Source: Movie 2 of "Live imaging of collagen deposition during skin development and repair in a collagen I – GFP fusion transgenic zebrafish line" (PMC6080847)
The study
The authors make zebrafish whose basal epidermal cells express fluorescently tagged collagen I, and use them to film collagen beneath the epidermis in living larvae, during skin development and after a needle stab wound to the flank.

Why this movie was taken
It combines the collagen line with a macrophage reporter to view both at a wound. The larva is a Tg(krt19:col1a2-GFP), Tg(mpeg1.1:mcherry) double transgenic on the low-pigment Casper background, wounded at 4 days post fertilisation and filmed from 3 days post injury, anaesthetised and mounted in agarose. Green: GFP-tagged collagen I made by basal epidermal cells. Red: mCherry in macrophages. Single panel, a 3D reconstruction of confocal timelapse stacks, covering about 15 h; the paper gives intervals of 10–30 min for its timelapses, not the exact one here. No clock is printed. Scale bar 25 µm.

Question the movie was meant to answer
What do macrophages do around the collagen at the wound site, and does the collagen change over the filming period, and if so how much and where?

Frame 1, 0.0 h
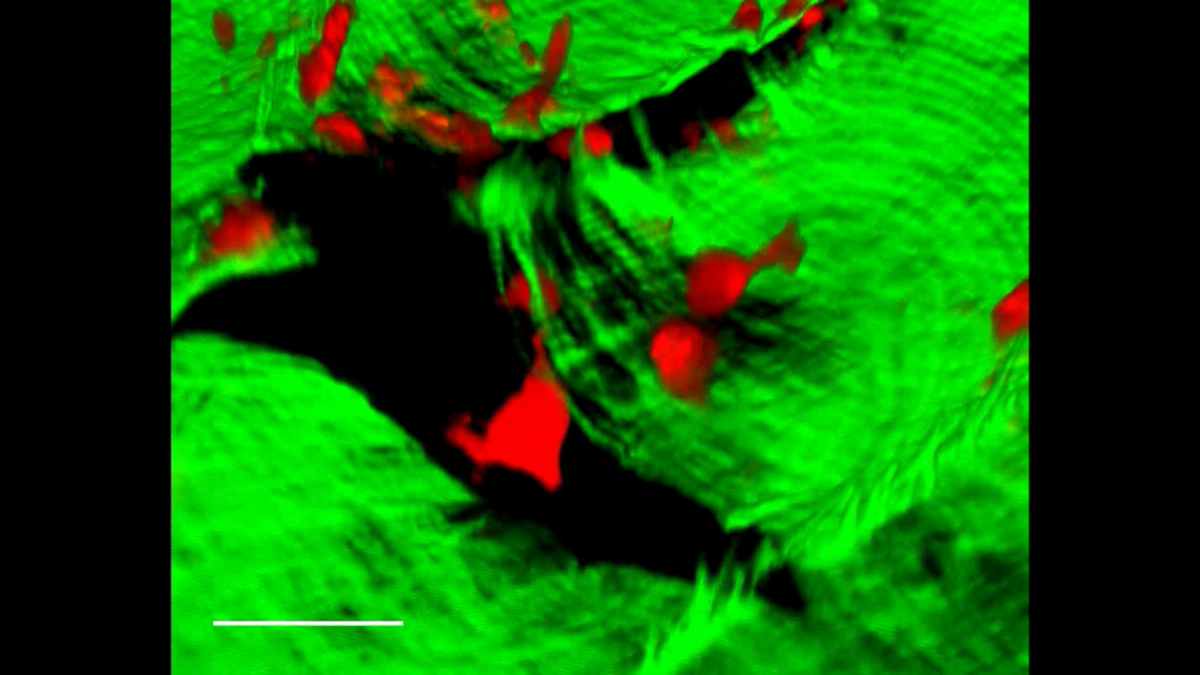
This is the skin of a week-old larva, where a thin epidermis rests on an almost cell-free sheet of collagen I. At this age the basal epidermal cells secrete the collagen themselves, and in fish larvae it is known to pack into crossed, plywood-like layers; the fine parallel striations in the intact sheet fit that. Col1a2-GFP marks this matrix, and mpeg1.1-driven mCherry marks macrophages, which can clear debris, degrade matrix and signal to repairing cells. The film asks whether they work on the torn collagen, and whether the sheet is remodelled or refilled.

Three days after the stab, the matrix is still broken. An irregular gap, roughly 20–30 µm across at its widest, separates the sheets, and frayed bundles hang from or bridge its margins. The gap means missing tagged collagen, not necessarily open skin: larval epidermis usually reseals within hours, but it is unlabelled here. Near the gap, striations bend and thin, probably from mechanical distortion or partial repair.

Macrophages are still present, with many along one torn margin. Some are rounded; the largest lies in the gap, extending processes toward a collagen strand and the opposite edge. They could be probing, clearing or remodelling matrix; one time point cannot distinguish these.

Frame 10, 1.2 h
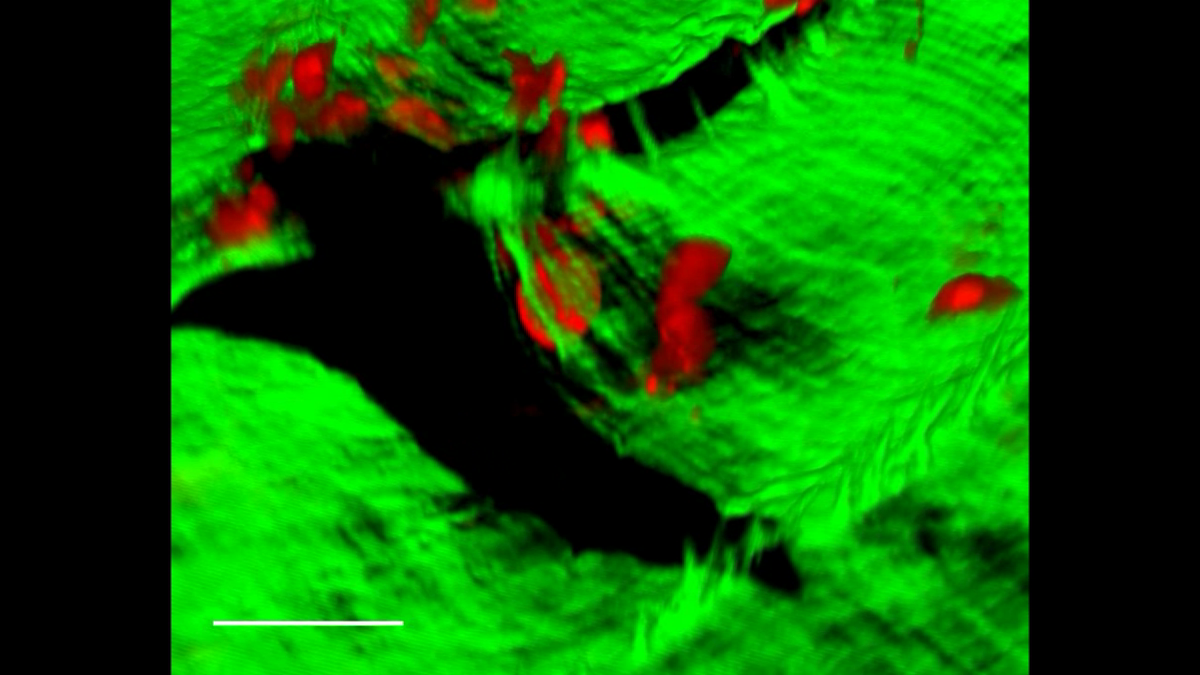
The macrophages are patrolling the torn matrix far faster than the collagen is being rebuilt. The large cell has left the open gap, and a large macrophage now sits among the frayed bundles about 20 µm away. It is probably the same cell, having merged with or displaced the smaller one there, though the step is too coarse to prove identity. Collagen strands cross in front of its body, so it appears to have squeezed beneath or between them. The mixed signal fits that overlap and is not by itself evidence that it has engulfed collagen.

The two rounded macrophages nearby have drawn into contact, and others have regrouped along the torn margin, as expected of cells crawling by amoeboid shape change.

The gap left behind keeps nearly the same outline, and the main bundles persist, so passage of a macrophage has neither visibly cleared nor refilled this matrix. A strand now clearer across the narrow slit may simply have been uncovered by departing cells.

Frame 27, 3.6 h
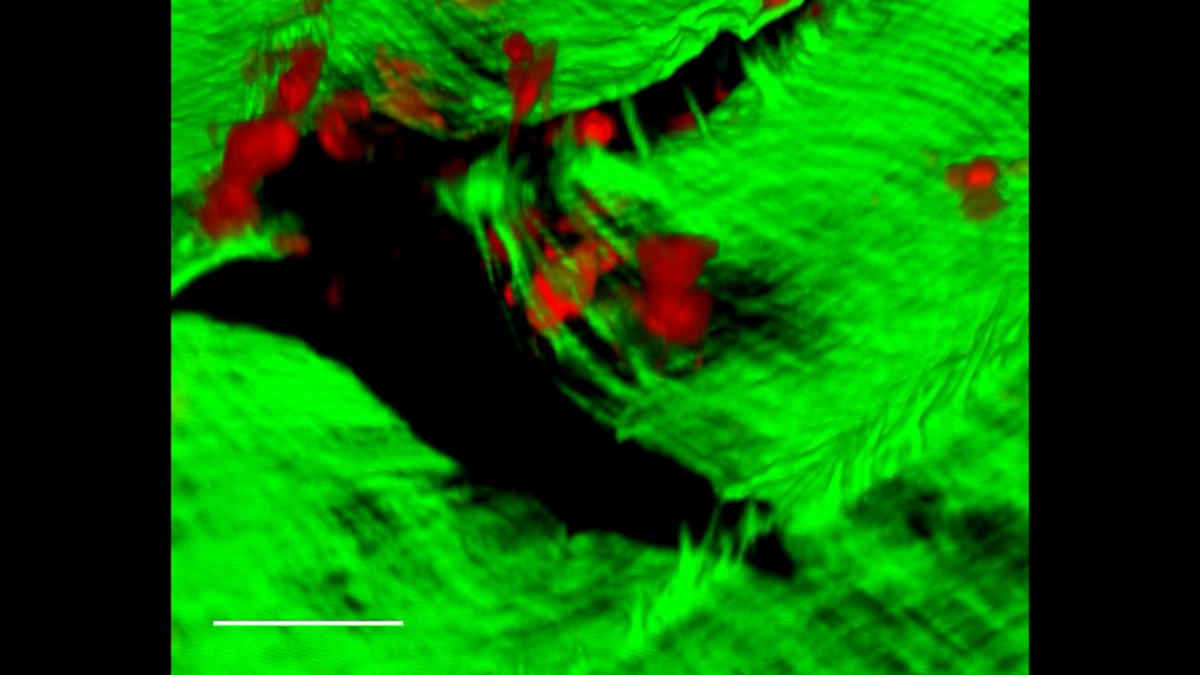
The macrophages now divide into cells that travel and cells that hold station while probing the matrix. The large one among the frayed bundles stays there but becomes more irregular. It appears to push a forked process past the strands into the gap around 3.2 h and largely withdraws it by 3.6 h, as expected of actin-driven sampling. The rounded pair also stays in contact beside a thinned patch of collagen, which could mean local clearing or simply a niche that holds them. By contrast, a cell over the intact sheet crawls roughly 14 µm.

At the gap's far corner, a large macrophage appears by 2.5 h, then elongates against its neighbour along the torn edge; it may have come up from another depth. Small mCherry pieces in the gap are probably process tips or cell fragments.

The collagen has not measurably closed. The lower sheet shifts 2–3 µm, but the neighbouring matrix on the other side of the gap's narrow end moves about as far, so tissue tilt or growth is likelier than contraction. The bridging strands persist despite hours of macrophage contact.

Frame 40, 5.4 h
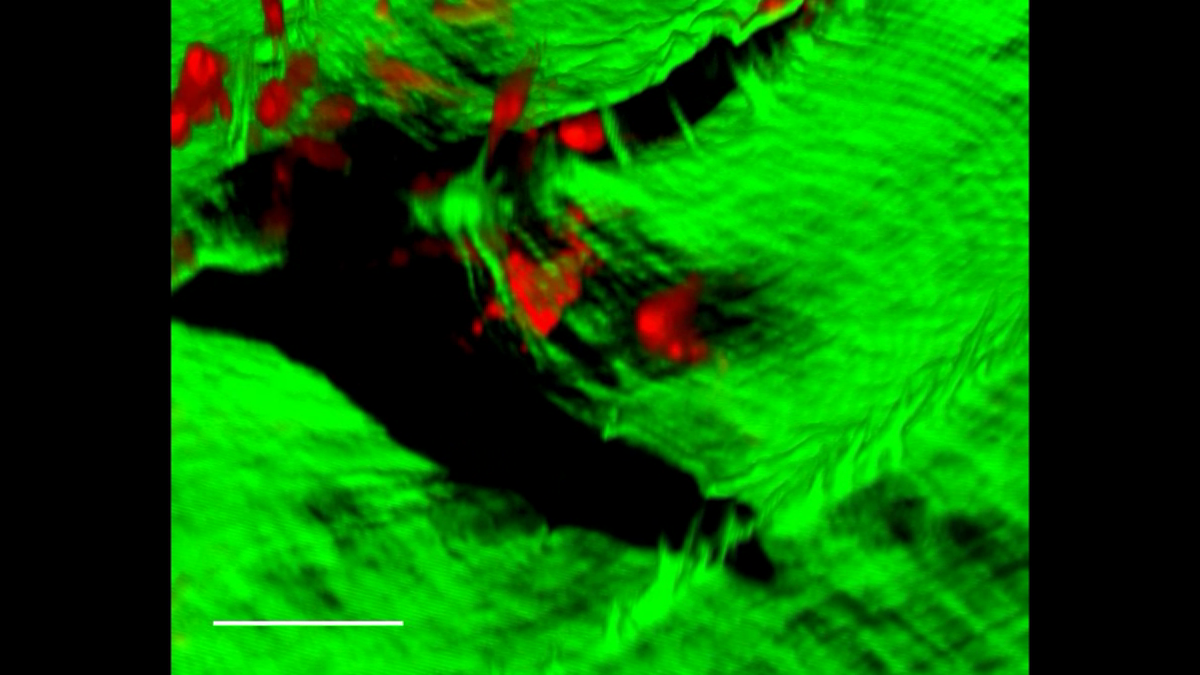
The macrophage in the frayed collagen samples the gap with a long process while keeping its body among the bundles. By 4.2 h it reaches some 15 µm along the torn margin; the process is still out, and beaded, near 5 h, then gone by 5.4 h, when only short tips point into the gap. This slower repeat of its earlier probing suggests searching, perhaps for debris or a foothold, rather than migration.

The rounded pair does not last: one cell disappears by 4.2 h, while its partner stays beside the thinned patch and becomes crescent-shaped. The crawler over the intact sheet also vanishes; both may have changed depth. At the far corner the large cells disperse, and by 5.4 h a slender macrophage arches between the collagen margins.

The gap does not measurably close, and most of the matrix around it drifts together by 2–3 µm, which argues against contraction. One local change stands out. A dense collagen knot on the torn margin moves about 2 µm away from the sheet across the slit, and the collagen joining the two is drawn into a single thin fibre, with a spindle-shaped macrophage lying against its far end. Tension on the fibre, a pull by the cell or tilt could each explain this. The other strands still cross the slit.

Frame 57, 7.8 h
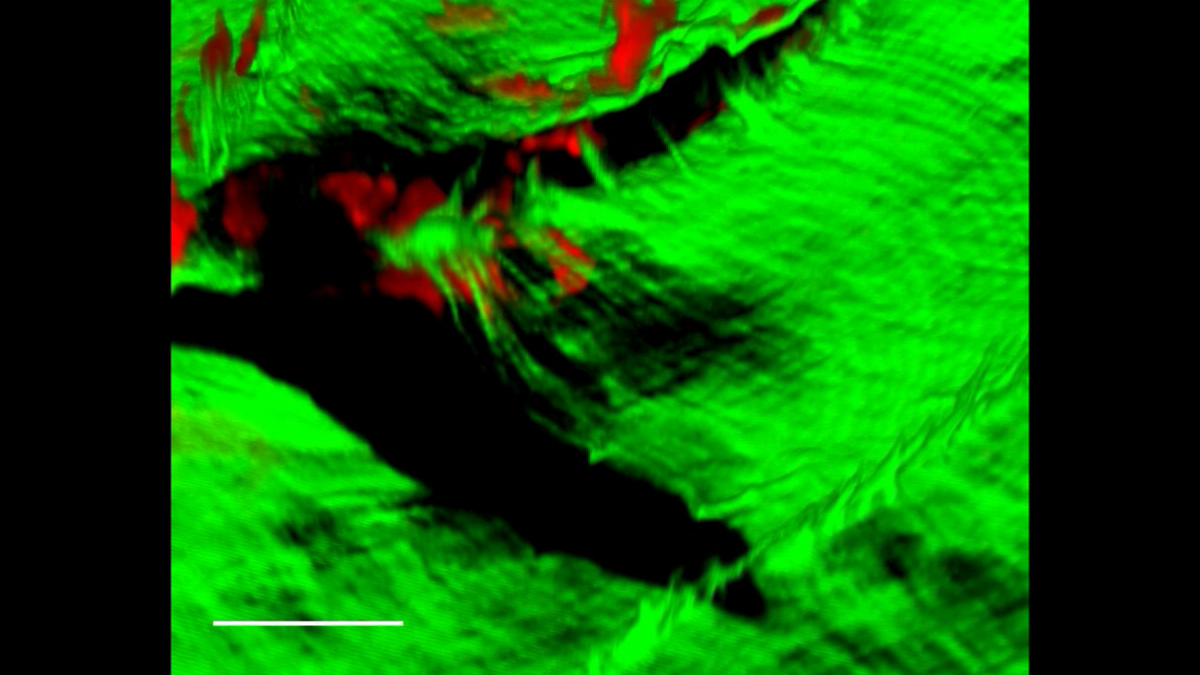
Macrophages are converging on the dense collagen knot at the gap's torn margin. A cell beside it swells by 6.7 h, when another is wedged between the knot and the neighbouring collagen. By 7.4 h macrophages lie on both gap-facing sides, one reaching about 15 µm into the opening, and by 7.8 h that process has mostly withdrawn. mCherry now also threads between the bundles. The macrophage long stationed there turns lacy and shrinks to a small body. Damaged matrix or a local chemoattractant could draw them together.

The crescent-shaped macrophage leaves the thinned patch between 6.2 and 6.7 h, exposing sparse striated collagen that does not visibly refill. It may have cleared matrix there or simply occupied an existing weak spot.

The collagen bridge across the slit gives way locally. Two fibres that reached the far sheet, one from the knot and one from the collagen beside it, end about 1 µm short at 6.7 h and roughly 5 and 3 µm short by 7.8 h, while two strands further along still span a slit of unchanged width. Most of the matrix also shifts 2–3 µm in the last step, but the far sheet only about 1 µm. The fibres may have snapped or been pulled free, perhaps by the wedged macrophage, but tilt out of the imaged depth could also hide their ends.

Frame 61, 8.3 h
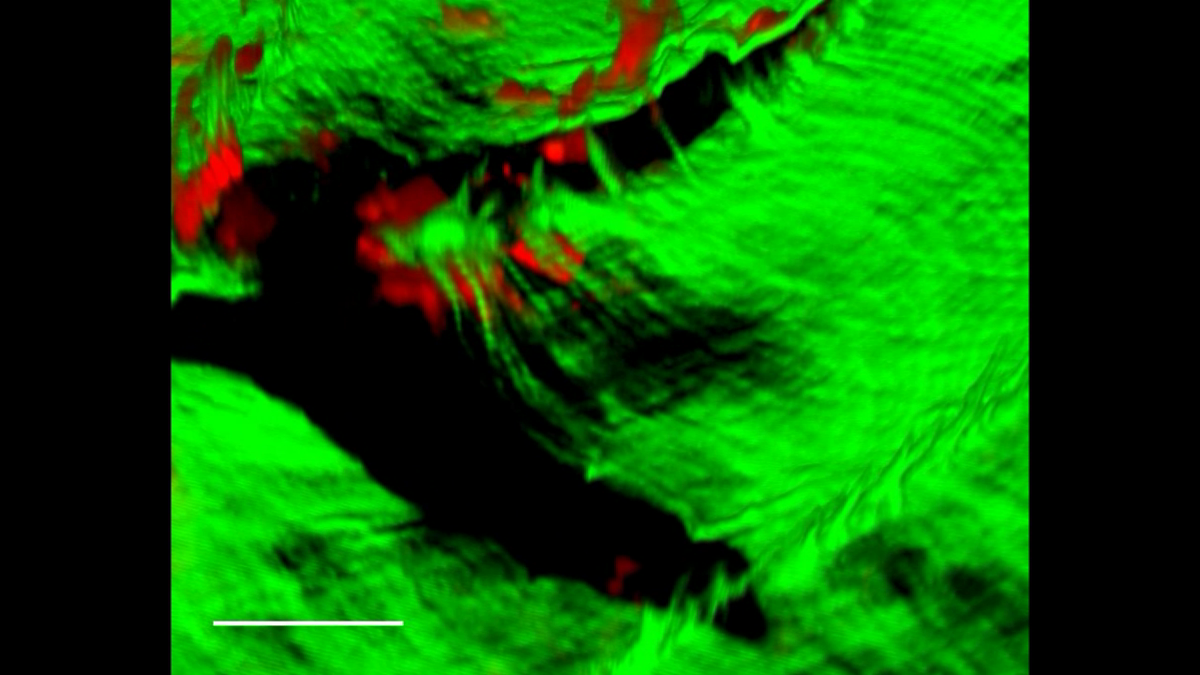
The macrophages have closed up around the dense collagen knot. Those above and below it now form an almost continuous cuff over its gap-facing side, after the upper cell drew back about 5 µm from the opening. The small cell among the frayed bundles also brightens and lies obliquely between strands, nearer the knot. This supports a local cue or favoured adhesion site, but the knot and its bundles persist, so there is no sign yet of digestion.

Elsewhere, the macrophage strung along the slit rounds up, and one at the gap's far corner elongates beneath or between collagen strands. Small mCherry pieces appear at the gap's narrow end, either the tip of an arriving cell or fragments. These changes fall within one recorded step, so their paths are unresolved.

The lower sheet moves 2–3 µm away while the knot barely shifts, so the gap looks slightly wider. Much of the neighbouring margin moves the same way, making uneven stretch, growth or tilt likelier than matrix loss.

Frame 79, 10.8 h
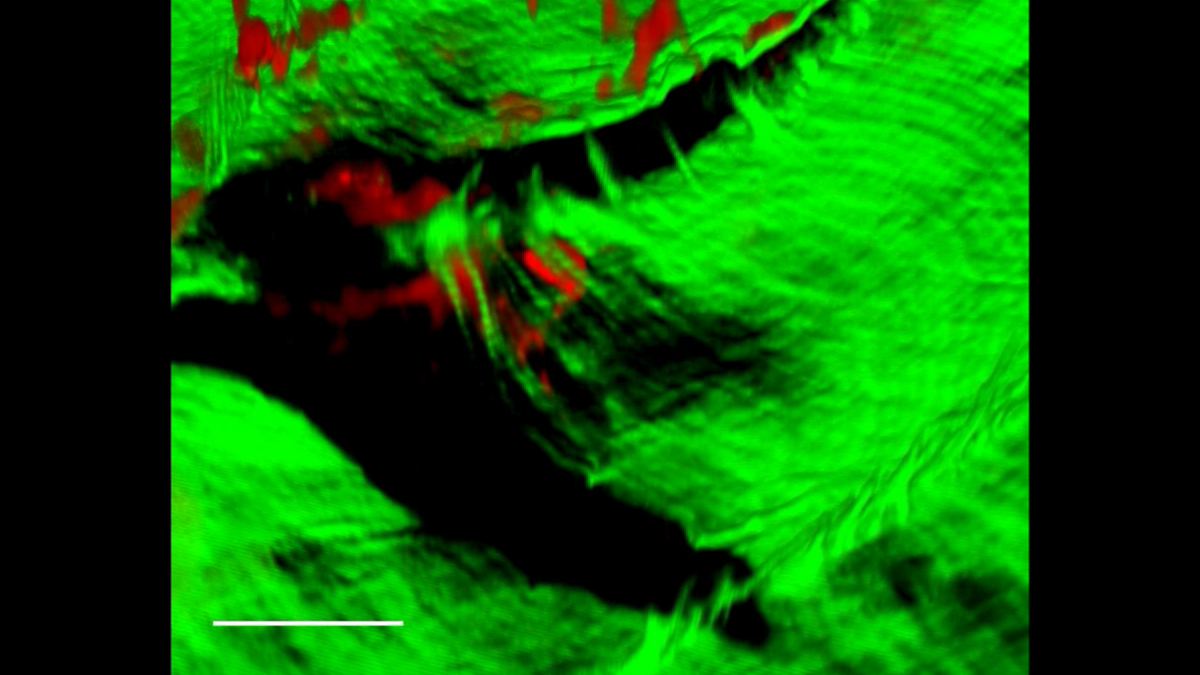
The macrophages' cuff around the collagen knot is a temporary gathering. By 9.6 h the upper cell extends back into the gap, while the lower one keeps its body under the bundles and sends a thin process about 20 µm toward the opposite collagen tongue. That process is fainter and beaded by 10.8 h but still out. The unlabelled gap therefore probably contains cells or matrix that give macrophages a foothold.

At the narrow end, the earlier mCherry pieces were probably the tip of an arriving cell: a branched macrophage spreads along the gap from 9.0 to 9.6 h and is gone by 10.4 h, perhaps to another depth. At the far corner, macrophages shift onto the neighbouring sheet, exposing more of the gap.

The uncovered knot, main bundles and the two remaining cross-slit strands persist. The upper cell overlaps a collagen speck already present at 8.3 h, so the mixed signal does not prove uptake. Macrophages search repeatedly, without measurable clearance or refilling.

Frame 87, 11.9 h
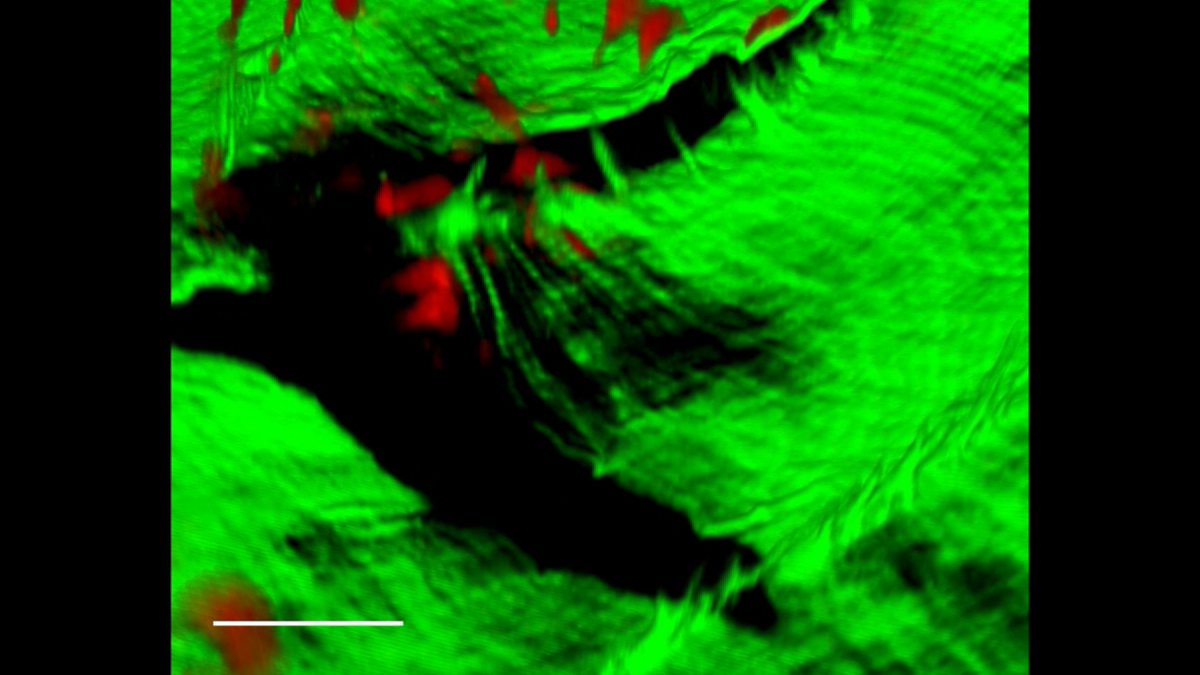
The macrophages are redistributing again. Around the knot, extended cells become compact while others gather in the slit. The lower cell draws in its process in stages, from about 20 µm at 10.8 h to about 13 µm at 11.4 h, and by 11.9 h it has a broad, notched body in the gap beside the bundles rather than beneath them. A body sitting there supports the idea that unlabelled cells or matrix provide a foothold. The upper cell also shortens toward the knot, from about 18 to 10 µm.

By 11.4 h most mCherry has left the frayed bundles, and macrophages appear in the slit nearby, one of them lying behind the short collagen spike beside the knot. Some cells may have crawled between these sites, but the steps are too coarse to trace them. By 11.9 h an elongated cell reaches from the neighbouring sheet to the slit. A blurred macrophage also emerges over the lower sheet, probably from another depth.

The vacated bundles and slit strands persist, so hours of contact have not visibly stripped them. The margins drift together by roughly 2–3 µm, leaving the gap essentially the same width.

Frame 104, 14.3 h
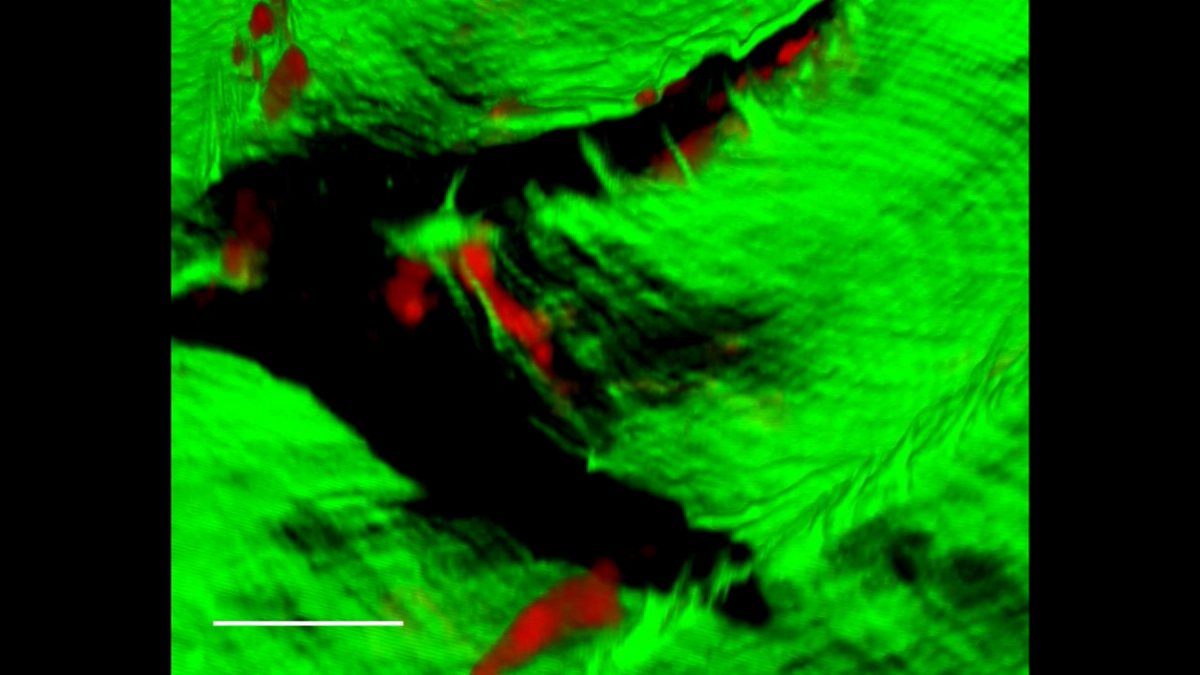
Macrophages are now crossing both the open gap and the torn bundles. By 13.2 h a branched cell about 25 µm long lies between the collagen margins, strengthening the case for an unlabelled foothold, but it has left that site by 13.9 h. At 13.9 h another macrophage spans the slit and narrows to beads as it threads between the knot and the neighbouring collagen; by 14.3 h a macrophage stretches about 18 µm along the frayed strands below. It is probably the same cell, having squeezed through and used the strands as a track.

The upper cell leaves the knot by 13.2 h, while the lower one remains. Others appear toward the slit's narrow end, and a large macrophage settles on the lower sheet.

The collagen rearranges along this route. The knot flattens and shifts about 3 µm into the gap, against about 1 µm for the remaining cross-slit strands. The thin collagen that joined it to its neighbour thins out, and the spike on that neighbour, behind which a macrophage lay until 12.5 h, becomes a blunt stub. The coincidence suggests that the passing cell pushed the pieces apart, although tilt or tissue recoil remains possible. The main bundles persist and the gap stays open, with no clear refilling.

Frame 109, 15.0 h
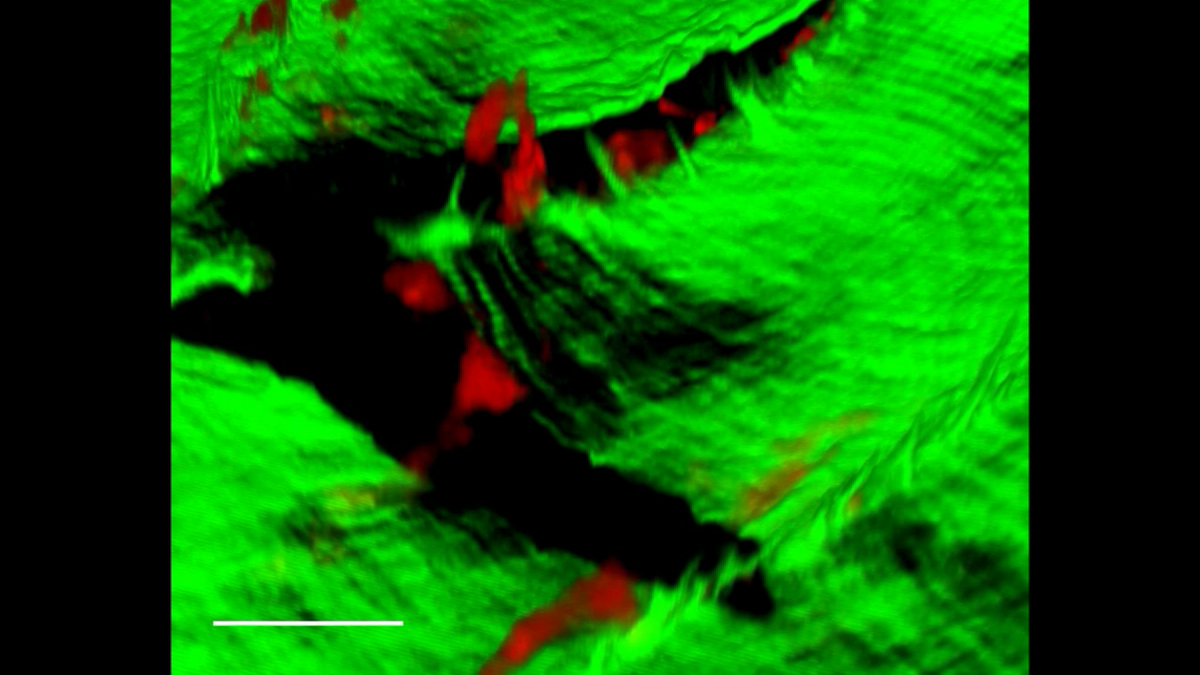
The macrophages redistribute once more without taking the torn matrix with them. The cell stretched along the frayed strands has left. A triangular macrophage now sits in the gap beside their lower end, trailing a beaded process to the opposite collagen sheet, about 20 µm in total. It may be the same cell having slid off the strands, but the change falls within one recorded step, so its path is unresolved.

Beside the knot, a forked macrophage, or two touching cells, now spans the slit with its arms lying over the far sheet's edge. Cells can therefore apparently bridge both margins, by gripping collagen or unlabelled tissue. The far-corner macrophages vanish, uncovering the collagen tongue, while a hazy cell appears within or beneath the intact sheet.

The vacated strands remain as distinct parallel bundles, and the knot barely moves. Over 15 h, macrophages have turned over continually, while collagen changes stayed local: beside the knot, two fibres that once bridged the slit no longer reach the far sheet and the knot has parted from its neighbour, but there is no measurable gap closure. Net repair is probably slower than this film, and macrophage effects on collagen remain unproven.

